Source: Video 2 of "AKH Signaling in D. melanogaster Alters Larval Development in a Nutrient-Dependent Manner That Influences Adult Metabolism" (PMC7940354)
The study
The authors ask whether adipokinetic hormone (AKH), a glucagon-like peptide made by the corpora cardiaca, plays a part in larval development, and whether it acts on the prothoracic gland (PG), the neighbouring steroid-producing gland.

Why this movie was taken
It is part of a calcium imaging test of AKH on the PG. The central nervous system and ring gland were dissected from larvae 88-90 h after egg hatching and kept in haemolymph-like saline. The calcium sensor GCaMP6m is expressed only in the PG (spok-GAL4); warmer colours mean higher calcium. Left panel: wild type AkhR+. Right panel: AkhR1, a loss-of-function deletion of the AKH receptor gene. AKH peptide (final 1 µM) was added 5 min into the experiment; this movie is block 4, 45 to 60 min. Confocal scans were taken every 5 s, 63x water objective; no clock or scale bar is shown. The bars under the panels are video player controls. The same two glands were also filmed in block 1 (0-15 min).

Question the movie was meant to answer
How does calcium behave in the PG late in the AKH incubation, with and without the AKH receptor?

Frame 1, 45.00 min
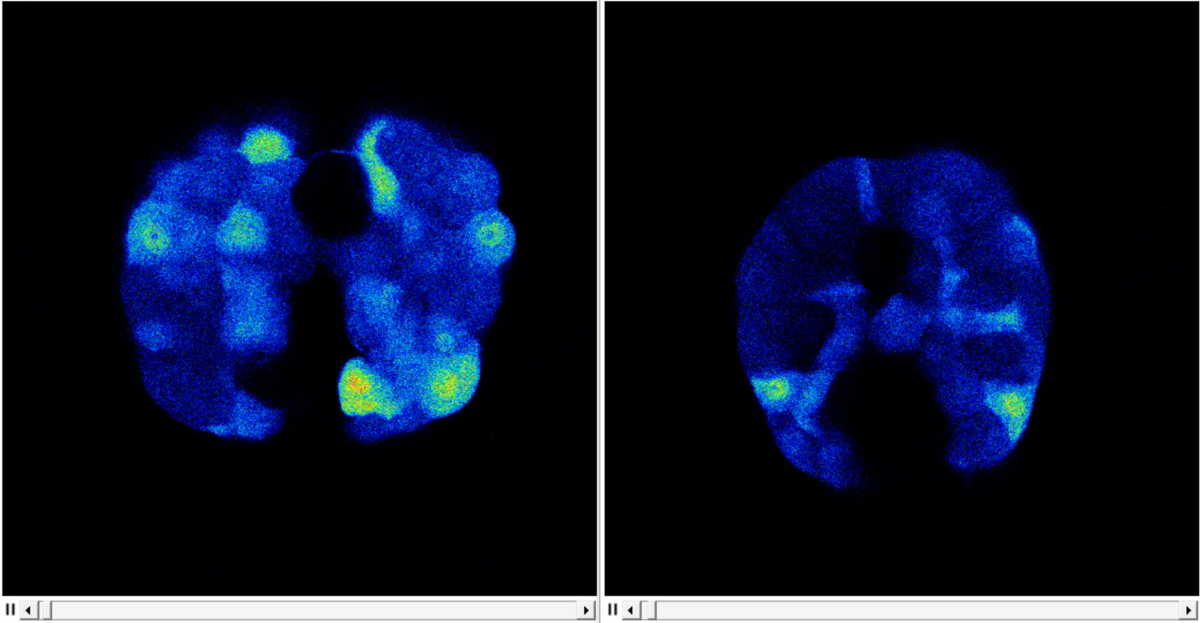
The prothoracic gland forms two lobes of large, polyploid secretory cells within the ring gland, wrapped around unlabelled midline tissue. That dark centre probably holds the aorta and the corpus allatum; the AKH-producing corpora cardiaca lie paired at the base of the lobes (PMC5295594). spok-GAL4 should be silent in all of these. The gland makes ecdysone from cholesterol, and earlier work links its release to calcium-regulated vesicle exocytosis (reviewed in PMC5295594) as well as to brain-derived PTTH and insulin signals. AKH binds AkhR, a G-protein-coupled receptor that in fat body raises cAMP and calcium through Gαq, phospholipase C and IP3 (PMC11696257). The experiment asks whether PG cells also respond, and with 1 µM peptide present for 40 min, this block tests late or sustained signalling; the AkhR1 gland controls for effects that need no receptor.

At 45 min both glands rest mostly at low GCaMP6m signal, with neighbouring cells differing sharply, so calcium is not uniform across either gland. In the wild-type gland several separate cells in both lobes are high, the strongest at one end beside the midline. In the AkhR1 gland fewer cells stand out, mainly one on each lateral edge, so some elevated signal exists without the receptor. One frame cannot tell active transients from steady differences in calcium or sensor level, nor link the contrast to AKH.

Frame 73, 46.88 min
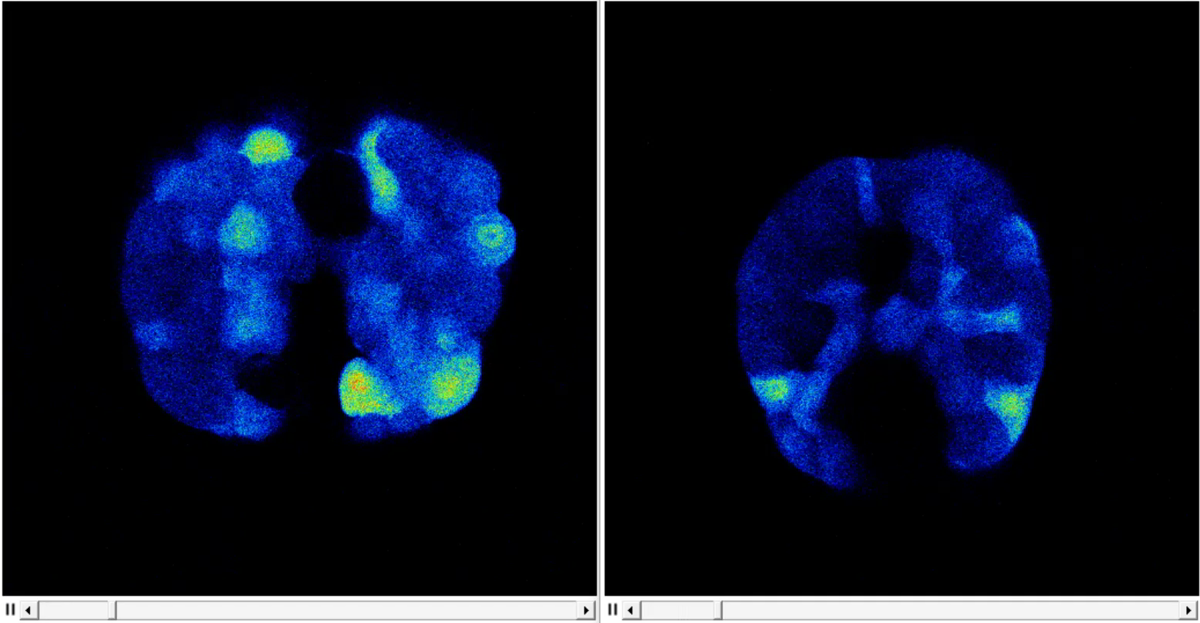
One lateral cell in a wild-type lobe ends a calcium transient here. Its GCaMP6m signal, high at 45 min, falls most of the way within about 20 s and reaches the level of its quiet neighbours by about 40 s, then stays there. The dimmer tissue on its midline side falls with it, perhaps because calcium or IP3 passes through gap junctions, or because light spreads from the bright cell. GCaMP6m itself typically releases calcium within seconds, so the slower fall probably reflects waning release or entry while SERCA and plasma-membrane pumps clear the cytosol.

As it clears, a second cell in the same lobe, bordering the midline cavity, produces a weaker transient of its own: it starts to rise near 45.1 min, peaks near 45.5 min and is back down by about 45.8 min, with a fainter swell near 46.7 min. So wild-type PG cells still start new calcium events 40 min into AKH exposure, and cells of one lobe act separately. The other bright wild-type cells, and those in the AkhR1 gland, change little over nearly 2 min, which fits sustained calcium or simply more sensor. The AkhR1 gland shows no transient, but two wild-type events cannot establish receptor dependence.

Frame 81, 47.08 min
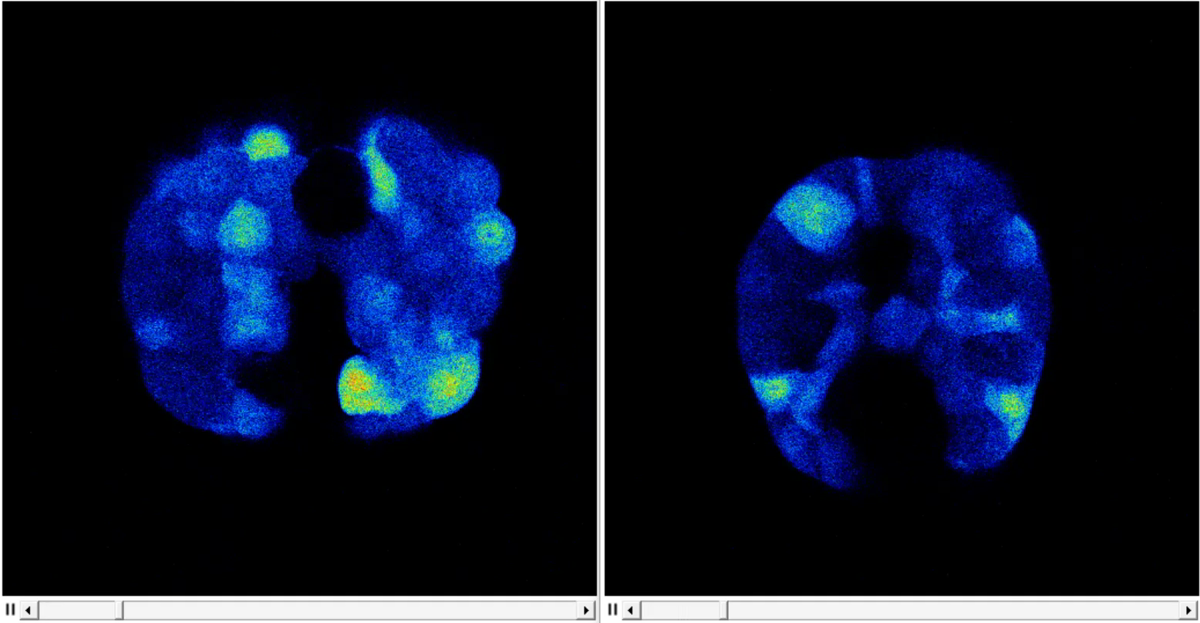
A single large cell in the AkhR1 gland fires a strong calcium transient, so PG cells can raise calcium without the AKH receptor. The cell had been as dim as the tissue around it. After a faint rise over the two scans before, its GCaMP6m signal steps up across the whole cell body around 46.98 min, between one scan and the next, and is still climbing about 6 s later. Such a fast, cell-wide rise suggests release from the endoplasmic reticulum through IP3 receptors, entry through plasma-membrane channels, or both; scans 5 s apart cannot separate these or show where it began. The trigger may be intrinsic activity or another receptor.

The signal stops sharply at the cell's borders and its neighbours stay low, so no spread through gap junctions is visible so far. In the same scan a small patch of a lateral-edge cell in the opposite lobe brightens weakly, and it is already fading in the next. The gland's outline does not move, so this is probably a real, very brief calcium rise; the shared timing could be coincidence or a common trigger. The large cell's earlier dimness meant low calcium, not missing sensor. The wild-type gland holds its pattern with no new transient. Transients alone therefore cannot mark AKH signalling; the comparison must rest on how often they occur and in how many cells.

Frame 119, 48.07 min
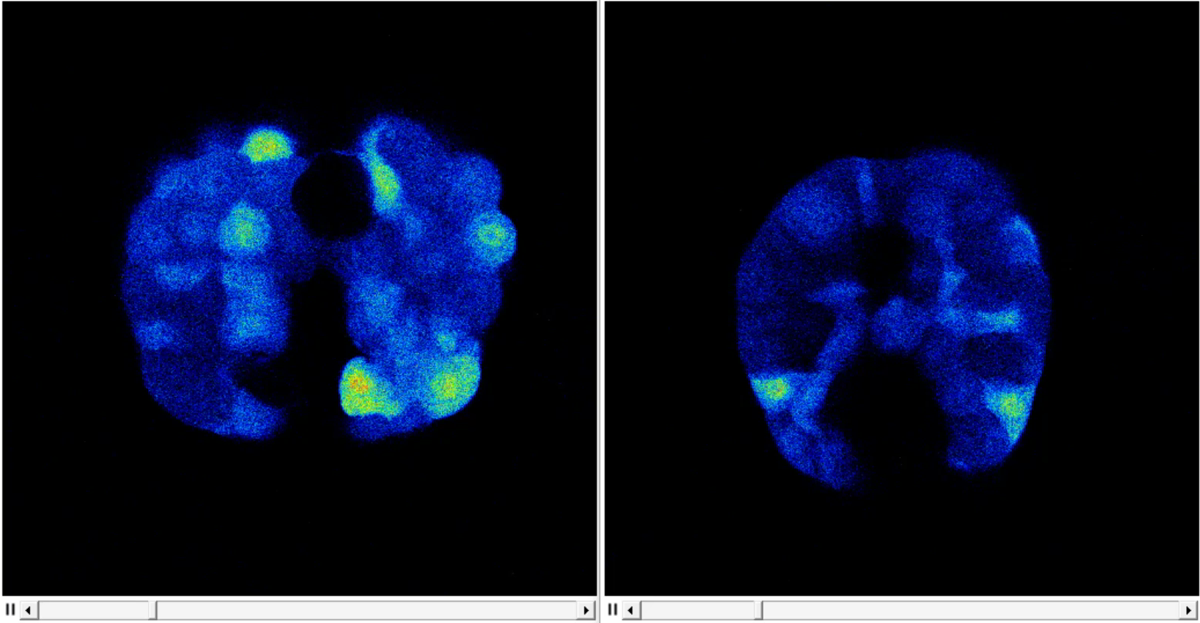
The active AkhR1 cell begins to clear its calcium without its immediate neighbours ever joining in. GCaMP6m stays high for roughly 40 s, to about 47.7 min, then declines; by 48.07 min the cell has lost about two-thirds of its rise but is still plainly above the surrounding tissue. Measured at half height, the event lasts about a minute. A step-like onset, a plateau and a slower return suggest sustained release or entry that then wanes while SERCA and membrane pumps clear it. The strictly local spread shows that gap junctions, if open here, did not carry an effective signal to the adjoining cells.

Near the end, the wild-type gland starts a different kind of event, in sequence. In one lobe a small cell on the midline side of the quiet lateral cell brightens first, from about 47.6 min and more steeply from 47.8 min. The lateral cell begins to rise only around 48 min, some 20 s later, while cells further along the same lobe stay low. Passage of calcium or IP3 outward from the inner cell would give this order, but so could a shared trigger with different delays. Whether AkhR drives it cannot be told.

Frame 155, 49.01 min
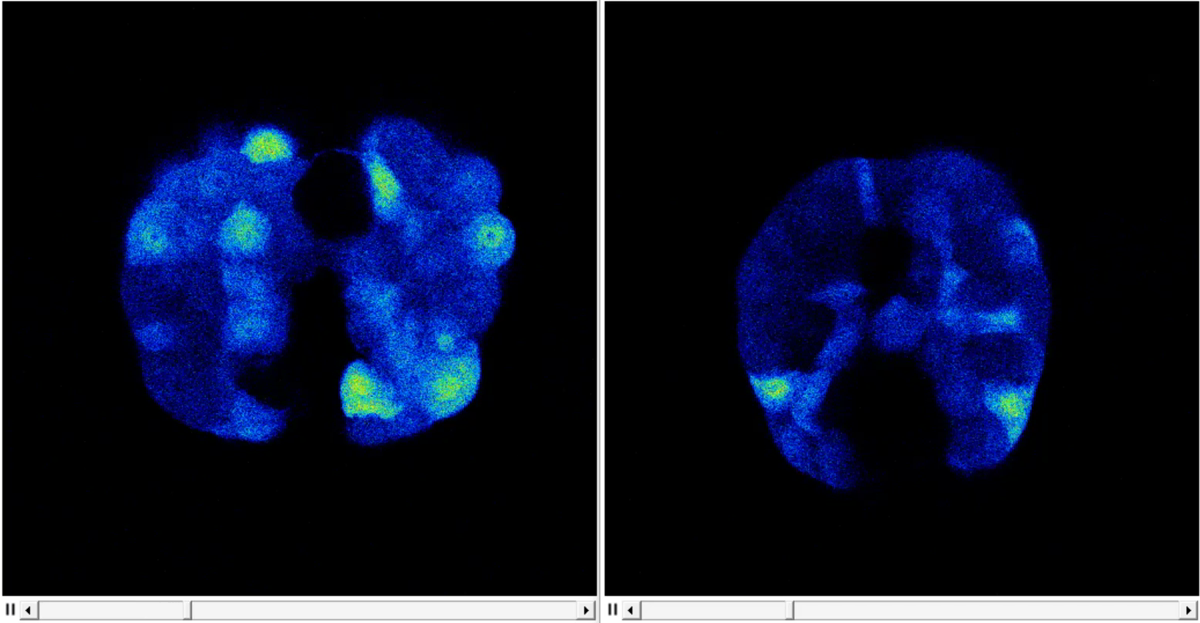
The wild-type activity becomes dominated by the large lateral cell, which fires after its smaller midline-side neighbour. The lateral cell's GCaMP6m signal jumps within about 9 s, stays high for roughly 30 s, then falls over the last 20 s and ends still above its starting level. The inner neighbour reaches half of its weaker peak about 10 s before the lateral cell does, and fades over the same period, while cells farther along the lobe stay low. Because the inner rise comes first, it cannot be just light spilling from the bright cell. A limited passage of calcium or IP3 from the inner cell to the lateral one would fit, with a larger regenerative release in the recipient; a shared trigger is also possible. No wave crosses the gland.

The AkhR1 cell sinks back into the dim background by about 48.5 min, completing its recovery, and no new transient starts there. Both genotypes thus produce step-like events lasting about a minute, which suggests a shared calcium release-and-clearance machinery. One more wild-type event still cannot show AkhR dependence.

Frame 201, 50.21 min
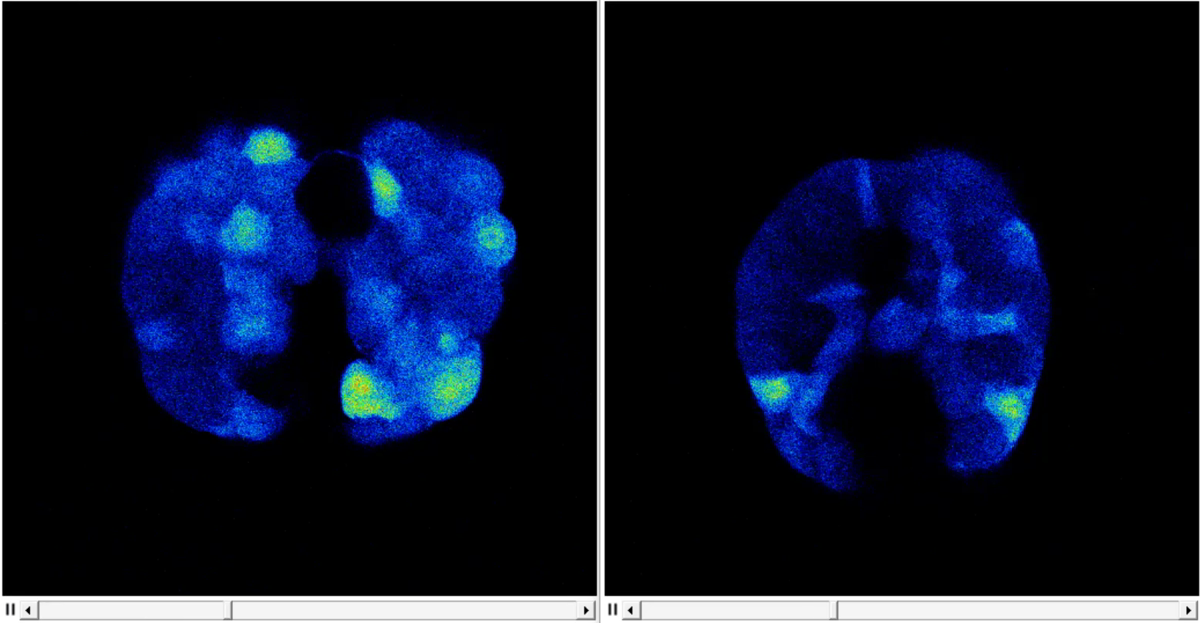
The wild-type lateral cell now finishes clearing its calcium, and both glands become nearly quiet. Its GCaMP6m signal drops mostly by 49.2 min, trails off until about 49.6 min, and then matches the low tissue around it. The event that began near 48 min therefore lasted about a minute and a half. The slowing tail is what SERCA and plasma-membrane pumps would produce, since they extrude less as cytosolic calcium approaches rest, though sensor unbinding may add a little.

By the end, from about 49.9 min, the wild-type cell bordering the midline cavity rises weakly again, the cell that gave a small transient near 45.5 min. The other bright wild-type cells show no step. The strongest, at one end beside the midline, is slightly dimmer than before, and its bright lateral neighbour varies with it, so a small change of optical plane is likelier than calcium clearance. The AkhR1 gland shows no new event, and its two bright edge cells stay steady too. Such constancy in both genotypes suggests sustained calcium or more sensor, neither requiring AkhR. With AKH still present, wild-type activity remains sparse and intermittent, without synchronized firing across the gland.

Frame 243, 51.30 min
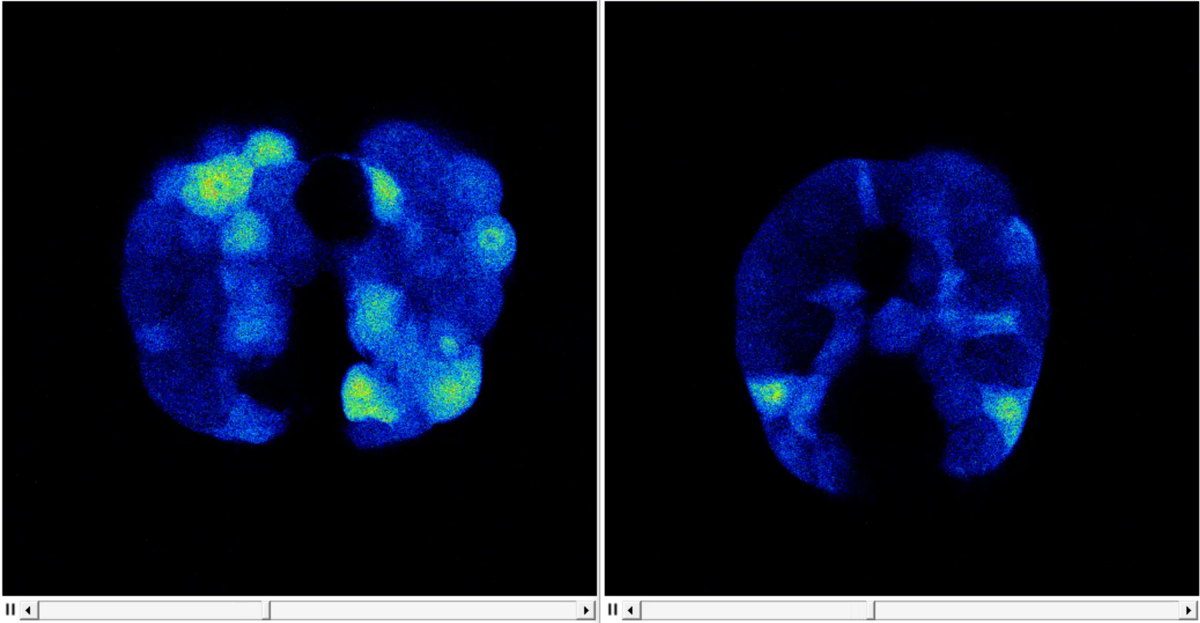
Two wild-type cells on opposite sides of the gland raise their calcium separately. A midline-side cell in one lobe starts near 50.6 min and reaches its peak within about 10 s, then holds most of that rise, with a brief dip, to the end, below the brightest cells. In the other lobe a large cell in the front half, between the lateral edge and a steadily bright front cell, starts near 51.05 min and climbs over three scans, about 15 s, to one of the highest GCaMP6m levels in the gland. Both rises are quick enough for regenerative release through IP3 receptors or for opening of membrane channels; the difference lies more in size than in speed. The second cell's dark centre with a bright surround probably marks its nucleus. Their distance and their onsets nearly half a minute apart, with most tissue between them unchanged, argue against a travelling wave.

The weak rise in the cell bordering the midline cavity fades by about 50.7 min. The AkhR1 gland starts no transient. Wild-type events now outnumber AkhR1 events, as AkhR signalling might produce, but one gland each, without pre-AKH activity in this block, cannot establish that.

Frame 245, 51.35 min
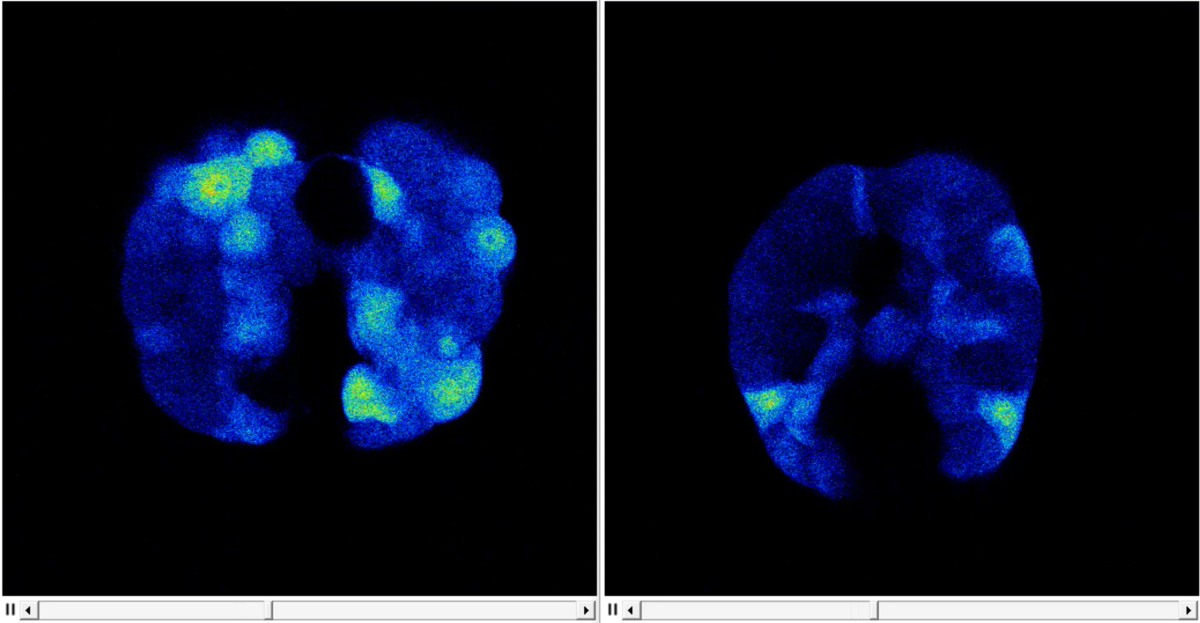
No calcium event starts in either gland; instead, the AkhR1 gland moves. Its whole outline shifts sideways, the midline cavity beside the commissure-like tissue narrows, and several cells change profile at once. One lateral-edge cell shows a larger, slightly brighter section, while a strip of cytoplasm deeper in the same lobe dims. Because these changes coincide with the shift, they most likely reflect a slightly different optical plane through the same cells rather than calcium entering one and leaving another. Attached tissue contracting, or the explant slipping in the saline, could cause this; the frames do not show which.

The two brightest AkhR1 edge cells stay high despite the move, so their elevated GCaMP6m is not an accident of one focal plane. In the wild-type gland, the two cells that recently raised their calcium remain elevated, with no visible clearance or spread over these few seconds. Small, slow differences in the AkhR1 gland after this point need caution.

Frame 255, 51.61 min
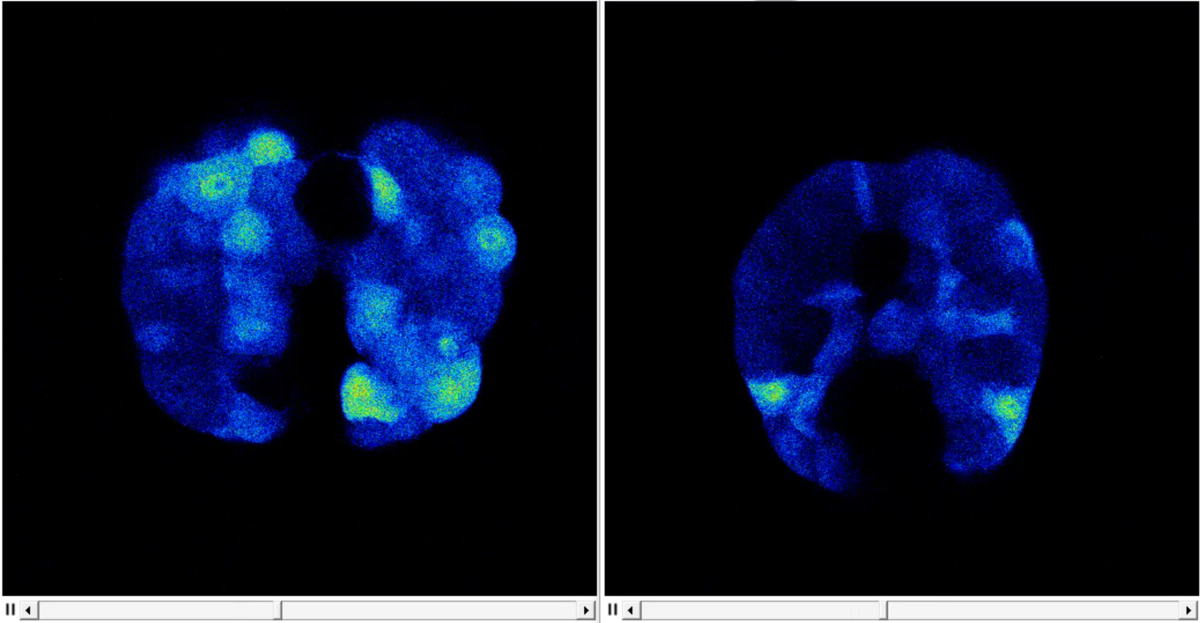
The large wild-type cell in the front half of its lobe, which jumped near 51.2 min, is already leaving its calcium peak. Its GCaMP6m signal drops mainly between 51.35 and 51.43 min, then holds at an intermediate level above its neighbours. This peak lasted well under half a minute, shorter than the earlier plateaus. A brief burst of release or entry that shuts off would fit, with pumps clearing most of the calcium while a smaller leak or influx sustains the remainder. As it falls, the small inner cell that led the lateral event near 48 min starts to brighten from about 51.45 min. The two are in the same lobe but not clearly in contact, so a signal passed between them is possible but unproven. The slowly fading cell in the other lobe stays elevated, slightly lower than before.

The AkhR1 gland starts no clear transient and moves back towards its earlier position. Its lateral-edge cell shrinks back toward a crescent while the deeper cytoplasmic strip brightens again, reversing the previous change. That supports a shifting optical section over calcium exchange between them; the two brightest edge cells remain high.

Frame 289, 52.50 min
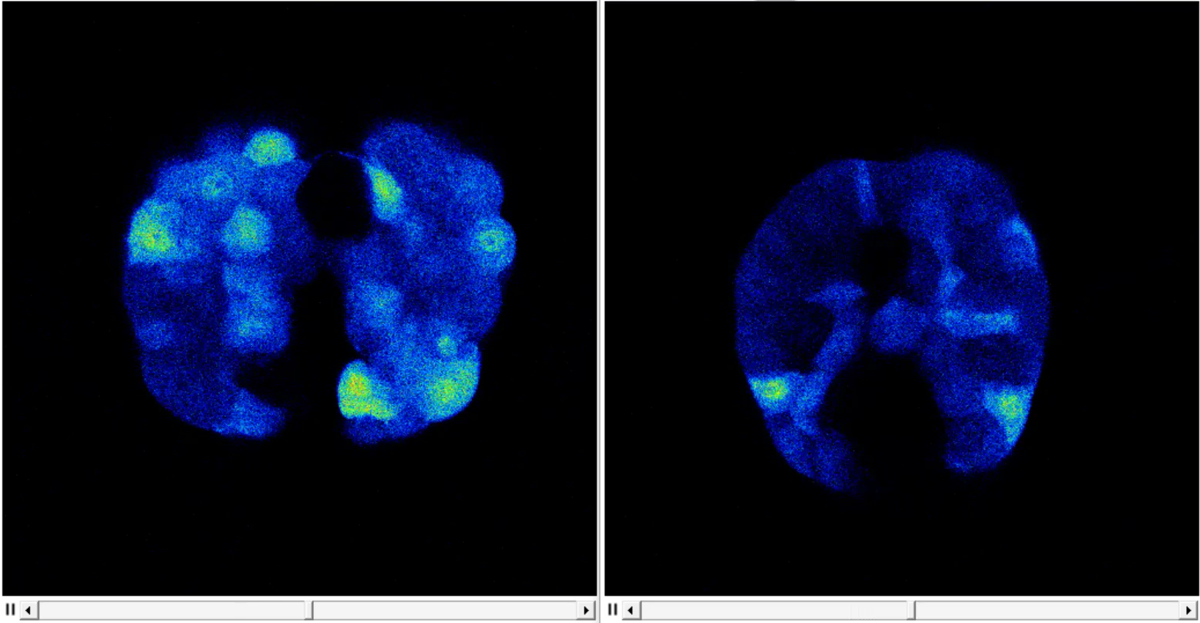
The wild-type gland now shows repeated signalling within one cell. The large cell in the front half of its lobe, which left its peak at 51.43 min, climbs again to a second peak near 51.95 min, then loses most of its GCaMP6m signal by 52.34 min. Its intermediate level was therefore a pause between peaks, not simply a leak decaying to rest. Repeated peaks could come from IP3 receptors closing and reopening as stores refill, or from renewed membrane entry. The cell bordering the midline cavity lifts weakly at the same time.

Meanwhile the sequence seen near 48 min repeats. The small inner cell, already rising since about 51.45 min, nears its peak by 52.0 min, and the lateral cell beside it steps up afterwards, between about 51.9 and 52.06 min, then stays high to the end. The inner cell reaches half height roughly 15 s before the lateral one. The same order twice makes coupling from inner to lateral cell, or a shared input with a fixed delay, more plausible than coincidence. In the other lobe, the cell recruited near 50.6 min fades.

The AkhR1 gland starts no transient; its bright edge cells persist. Wild-type activity thus remains more frequent, though still from one gland per genotype.

